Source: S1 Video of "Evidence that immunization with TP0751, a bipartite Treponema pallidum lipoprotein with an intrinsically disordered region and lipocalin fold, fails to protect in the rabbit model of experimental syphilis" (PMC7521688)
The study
The authors re-examine the structure, expression and vaccine potential of TP0751. Rabbits were immunized with full-length recombinant TP0751 (residues 25-237) in adjuvant, or sham-immunized, then challenged in the skin of the back with T. pallidum. At sacrifice on day 23 after challenge, popliteal lymph nodes from each rabbit were disrupted and injected into the testes of a naive rabbit, to test whether live spirochetes had spread from the skin.

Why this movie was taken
It is part of the lymph node transfer test. It shows testicular exudate from recipient rabbit #381, which received nodes from a TP0751-immunized rabbit. Single-panel darkfield microscopy, greyscale, with no stain or fluorescent marker: anything that scatters light appears bright on black. The paper does not identify the individual structures in the field. Frame interval and scale are not given; there is no printed clock or scale bar.

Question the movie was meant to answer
Are spirochetes present in this exudate, and if so, how are they arranged and do they move?

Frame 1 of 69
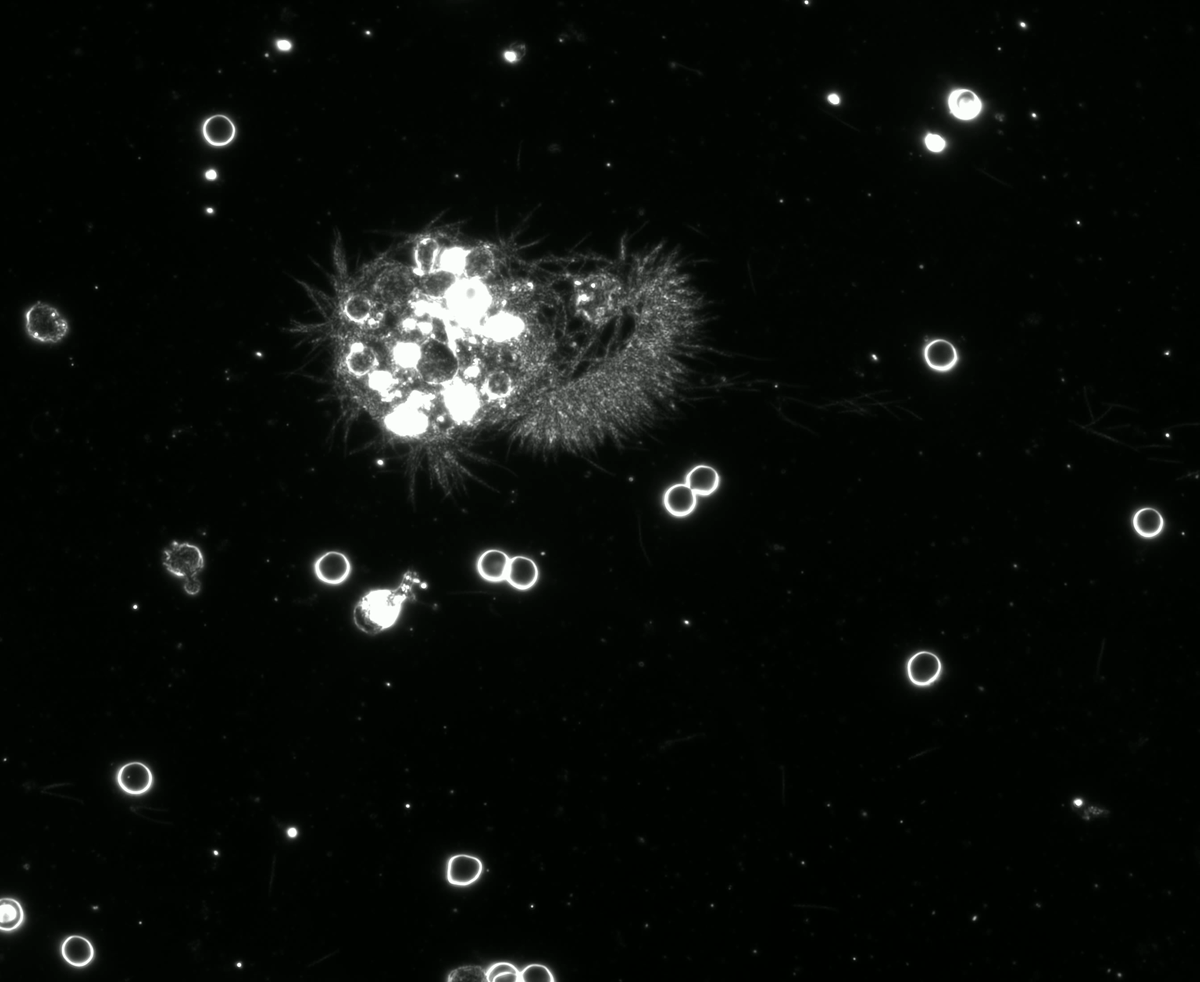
The exudate is inflamed testicular fluid from a naive rabbit, which serves as a living amplifier: if any viable *Treponema pallidum* travelled from the immunized donor's skin to its lymph nodes, they could multiply here. In other work, the spirochete is about 0.2 µm thick and 6-15 µm long. It swims by rotating periplasmic flagella, which turn and flex its wavy cell body, and it attaches readily to host cells and matrix. The test is whether such organisms are present, and whether they move.

The smooth, bright-rimmed discs, some touching in pairs, are most likely red blood cells. The granular or blebbing cells are probably leukocytes or damaged testicular cells. Between them lie faint, slender filaments, roughly one to two red-cell diameters long, which fits treponemes of about 7-12 µm; some lie in loose tangles beside the large clump.

That clump holds strongly scattering granules and vesicles, probably host cells and debris, and bristles with fine filaments, in tufts on one lobe and as a dense fringe on the other. I read these as many spirochetes anchored by one end, with their free ends outward. Cilia, sperm tails or fibrous matrix could look similar, and one still frame cannot show motility; independent bending and swimming would support spirochetes.

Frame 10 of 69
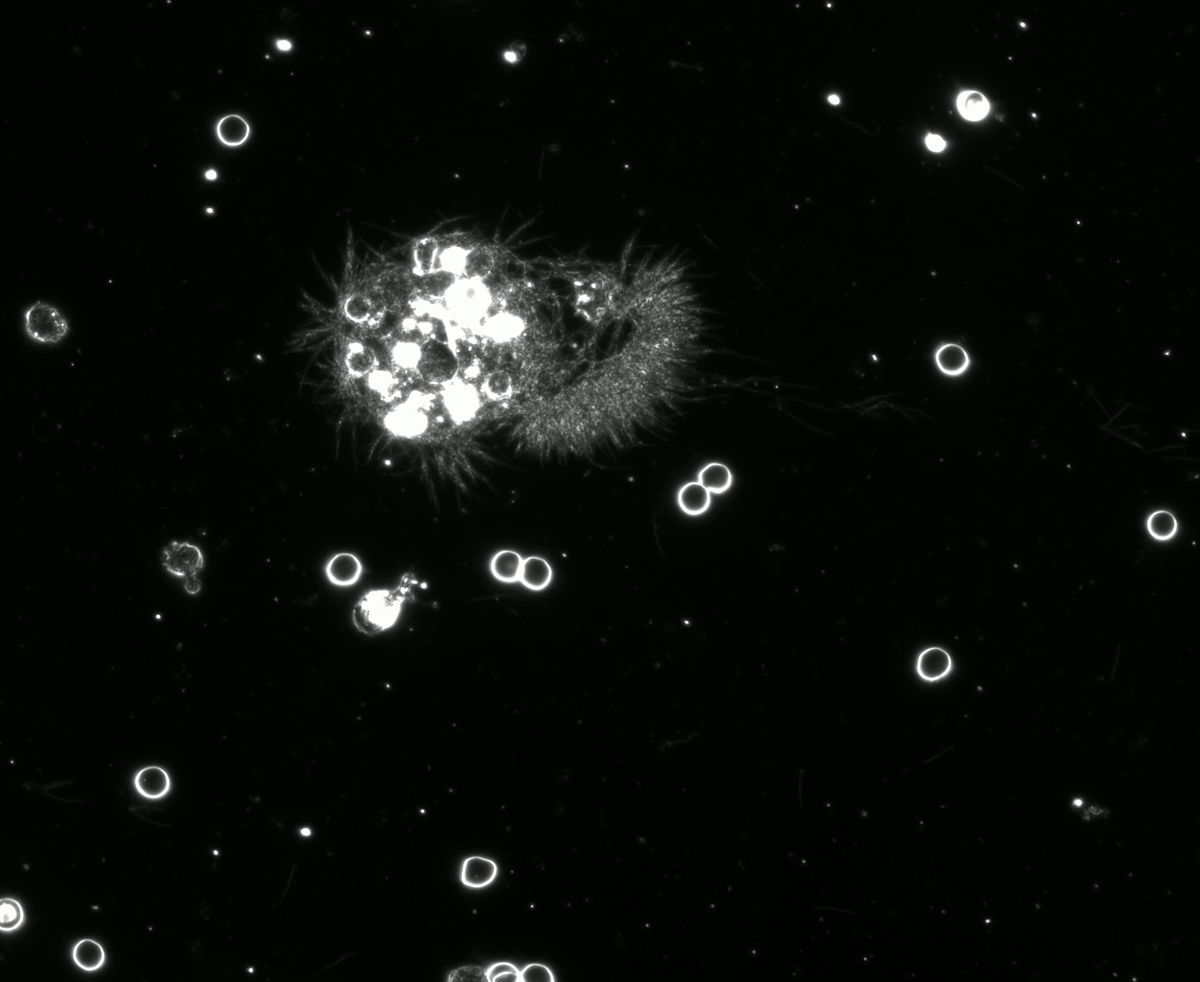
The anchored filaments at the clump are moving where they stand. The granular core and the blebbing cells keep their places, probably because they adhere to the glass, while the tufts around the core splay, close up and change direction from frame to frame. This bending is not all in one direction, so it looks more like filaments held at one end and flexing separately than like a rigid fibrous matrix. It fits treponemes whose periplasmic flagella keep rotating while one end is attached; in culture with epithelial cells, *T. pallidum* holds on by a single pole with the other pole free (PMC13720188). Fluid flow and thermal jostling could contribute, and cilia are not excluded.

The red cells show that flow is present: singles and touching pairs drift the same way, by up to about half a cell diameter. Several free filaments travel with them over a similar distance, so that movement is passive; a few others stay put, probably stuck. I see no clear swimming against the drift. That does not by itself mean the organisms are dead: in fresh lesion samples the spirochete rotates vigorously and moves forward, but motility falls within hours of collection (PMC12413778), and the age of this sample is not given.

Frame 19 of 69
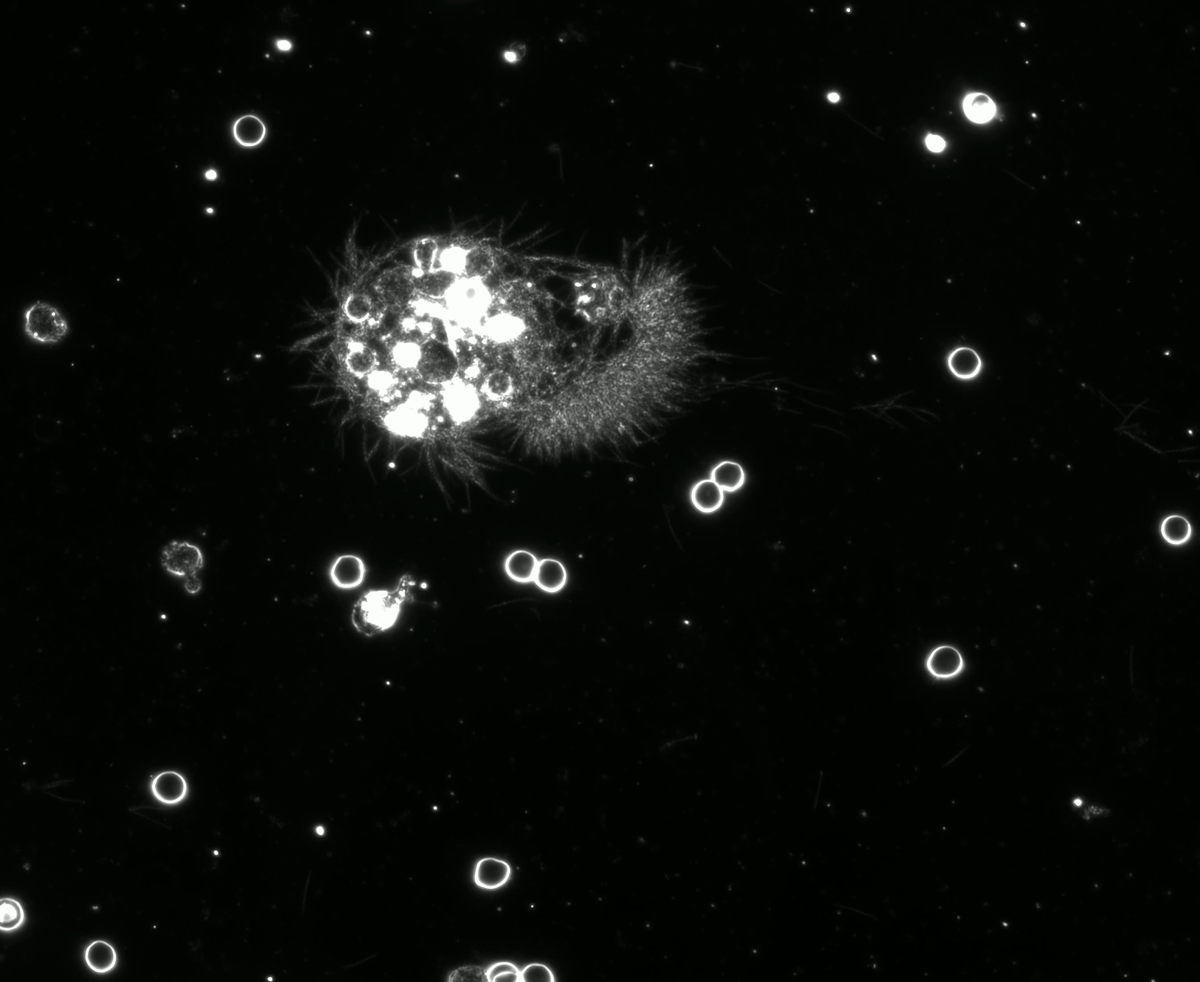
The spirochete-like filaments stay anchored to the clump and keep flexing, while the fluid goes on carrying loose cells past. Most red cells have drifted a further third to half a diameter; one beside the blebbing cell lags, perhaps through contact with the glass or its neighbour. Several free filaments move with the red cells and keep nearly the same tilt, so passive transport is enough to explain them. Others stay put, probably attached to the glass.

The tufts give the more useful evidence. Those on the upstream side still point into the flow, and neighbouring tips separate and converge without a common downstream sweep, so drift alone explains their movement poorly. Flagella-driven bending of tethered treponemes fits better, although flow is weak near surfaces and thermal motion remains possible. The dense fringe keeps its outline and shows no travelling wave, which slightly weakens the cilia alternative, but the unknown frame interval could hide a fast beat. No filament clearly detaches or swims.

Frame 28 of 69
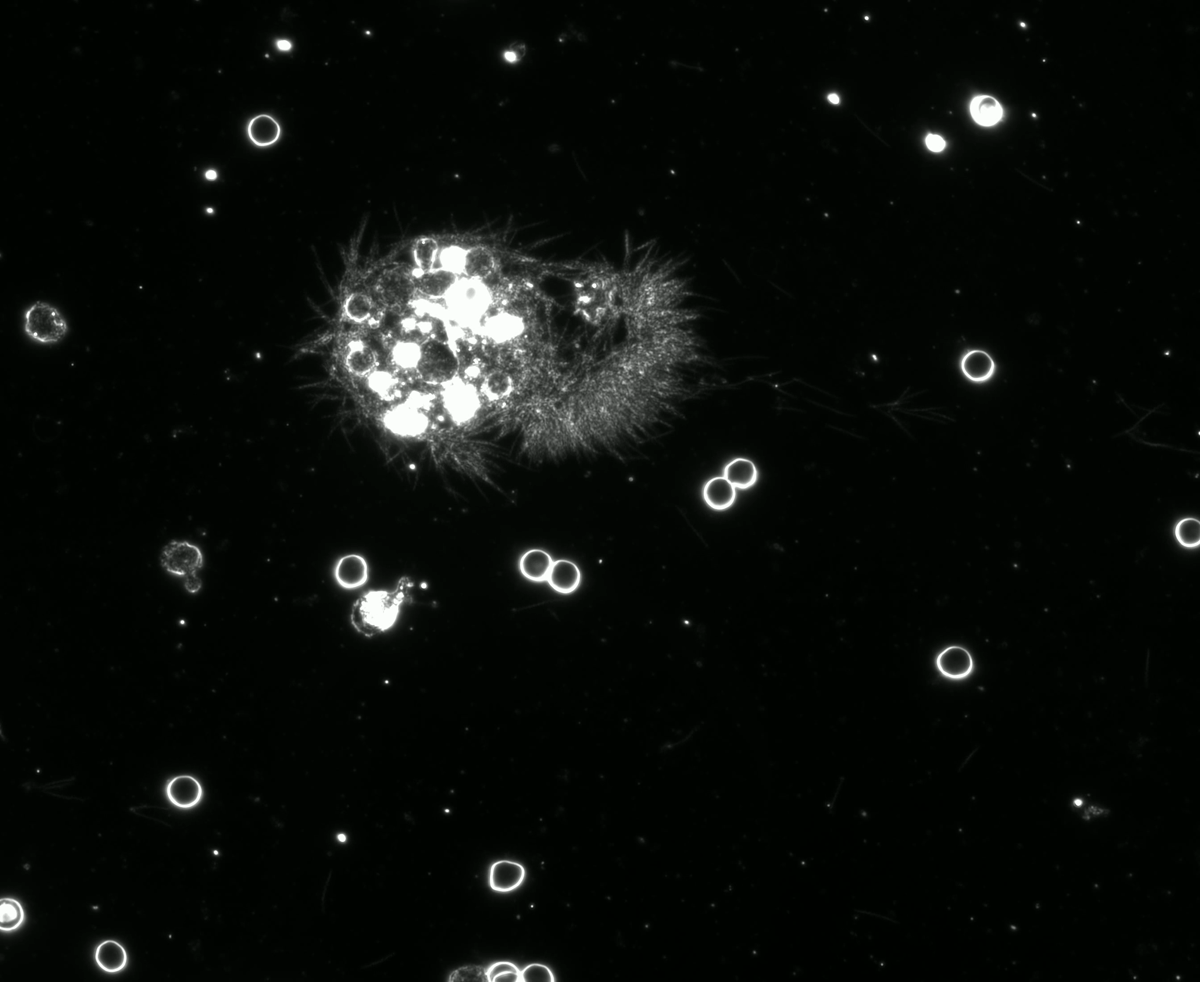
The spirochete-like filaments now seem to be held in three ways: to the clump, to the glass, and probably to each other. The tuft beneath the granular lobe loses its long, splayed outline as its tips swing into a shorter, more sideways fan, while the core stays still, which again fits bending from anchored ends. A lone filament in the open fluid gives cleaner evidence: it stays in place while nearby cells drift, yet its outline changes to a shallow S. Active flexing of a glass-bound treponeme would explain this, though thermal motion or a small tilt out of focus could too. Upstream, small groups of two or three filaments share a fixed base on the glass, and their free ends shift while a red cell drifts across one group.

Downstream of the clump, a loose spray of filaments drifts as a unit, probably linked by their ends. Red cells move about 0.3-0.4 diameter and most loose particles keep the same pace; only the fastest reach about 0.6, probably because they ride faster fluid farther from the glass. Some drifting filaments change tilt, but shear could turn them; none clearly swims.

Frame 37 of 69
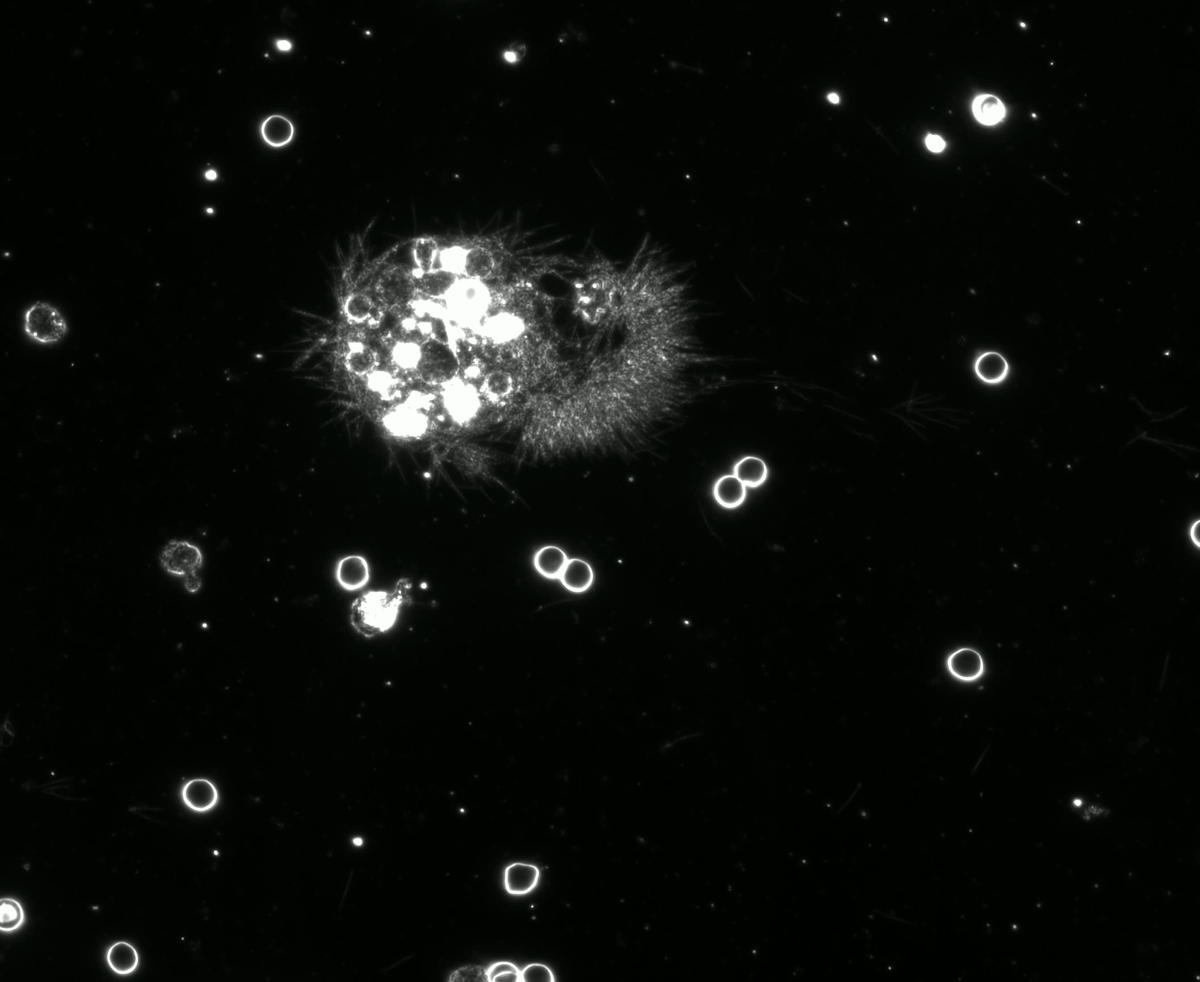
The spirochete-like filaments keep bending on their anchors without gaining ground, so any motility still shows as local flexing, not travel. Beneath the granular lobe, the tuft repeatedly splays and regathers its tips while its base holds. Nearby red cells move only one way, so a simple push from the flow explains this reversible motion poorly. A loose particle threading past the tuft behaves differently from them: it moves on, then almost stops as it reaches the tuft, with a fine filament projecting from it, so the filaments may be touching or holding it. The lone glass-bound filament stays put at one end while the other swings lower, flattening its earlier S. Rotating periplasmic flagella would probably produce such bending, but Brownian motion of a tethered filament is not excluded.

Most red cells drift another 0.3-0.5 diameter, while the one beside the blebbing cell stays nearly fixed, which strengthens the case for adhesion. The linked spray travels with the flow and largely keeps its form. A looser group farther downstream also drifts, but its filaments change their angles and curvature, suggesting flexible links between them, though shear or rotation through focus could contribute. A tangle of filaments also arrives from upstream with one strand curled into a ring, so these filaments can bend very tightly. I see no clear detachment or directed swimming.

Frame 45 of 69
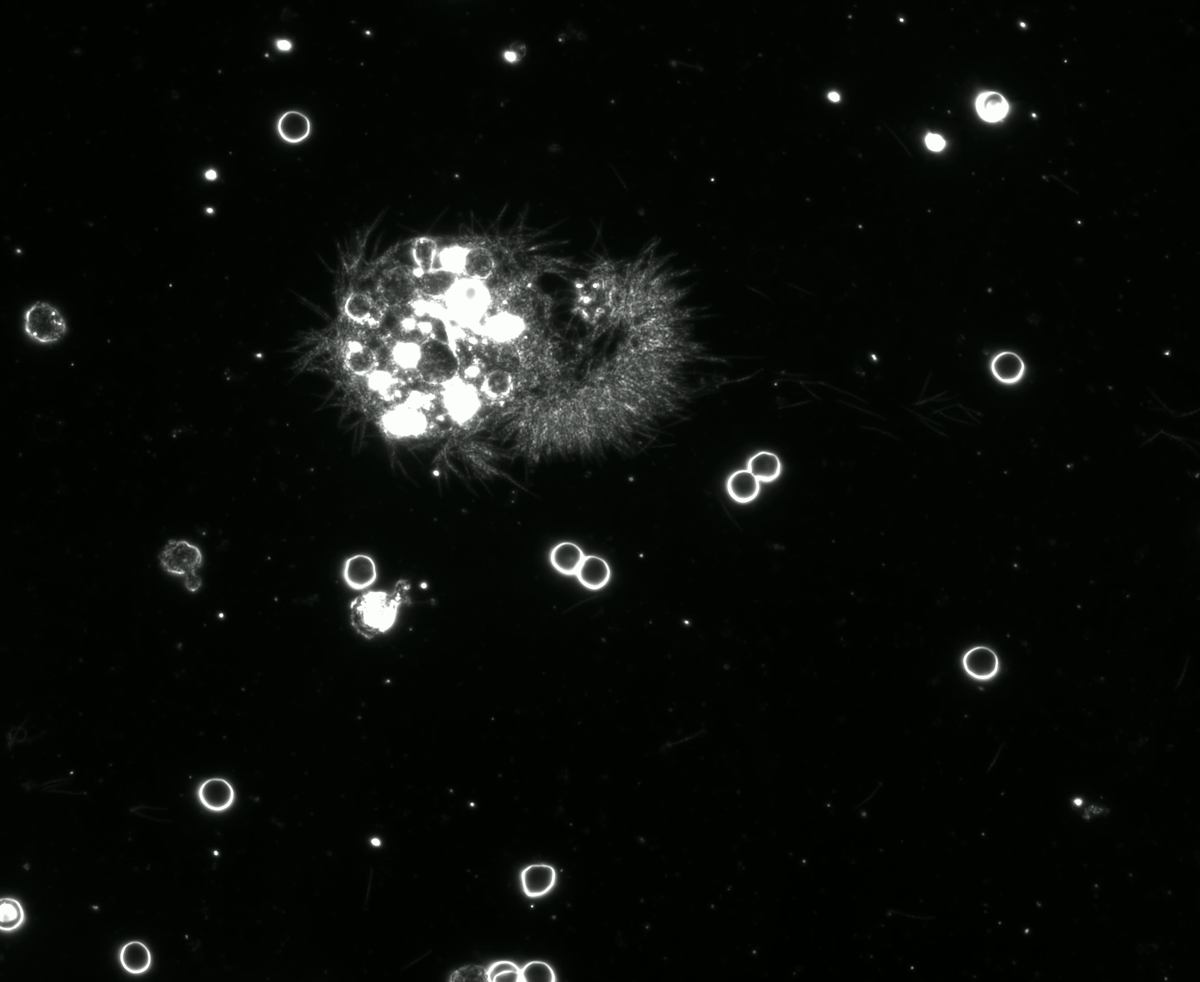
The spirochete-like filaments still flex without swimming free, but the loose chain running downstream from the fringe parts from it. Until now its rear filaments overlapped the fringe's projecting tips; a dark gap opens between them and the drifting filaments move away while the projecting ones stay. The flow briefly quickens by about half, as the red cells show, so the stronger drag may have pulled loosely joined filaments apart. They could also have been only overlapping in the image, and nothing shows the chain leaving under its own power.

The linked spray ahead rides the fluid about half a red-cell diameter and no longer keeps its form: its filaments spread apart, and the leading ones appear to bend toward a hooked tip. A stiff aggregate would keep its angles, so this suggests flexible organisms joined at their bases, although shear or tumbling through focus could add to it. At the fringe, a long projecting filament changes its curve while its base stays within the mat. The tuft beneath the granular lobe splays again, and the lone glass-bound filament straightens further in place.

Most red cells drift 0.4-0.5 diameter in slightly fewer frames than before. The one beside the blebbing cell moves again, by about a quarter diameter, so its hold is weak and the faster flow may have overcome it.

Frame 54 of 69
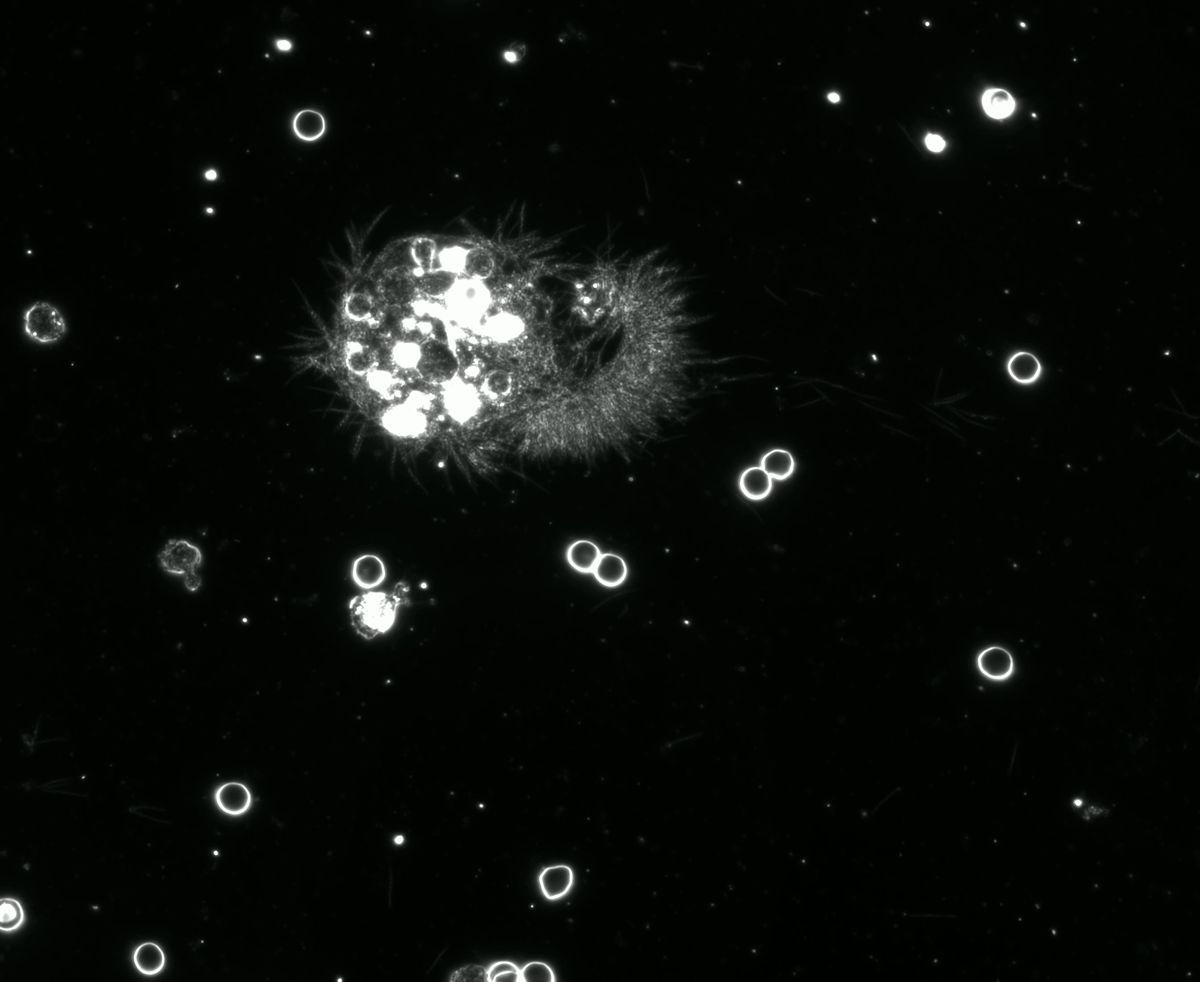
The spirochete-like filaments stay tethered and keep rearranging locally, with no sign of leaving the clump. Within the fringed lobe a dark cleft opens wider and shows separate strands, so this mat is probably a loose weave of flexible organisms rather than a solid matrix, though a small focus change could contribute. At its downstream edge, projecting filaments straighten where one was bent, while the tuft beneath the granular lobe draws its long tips back into a shorter fan. A small particle beside this tuft barely advances and edges toward it, while other loose particles travel most of a red-cell diameter; the filaments may be snagging it, or it touches the glass.

The linked spray loses its hooked tips and re-fans as it drifts. Its bending is therefore reversible, but one free filament turns more upright as it rides the flow, so shear cannot be dismissed. Red cells move about 0.4-0.5 diameter, and no filament clearly outruns the fluid.

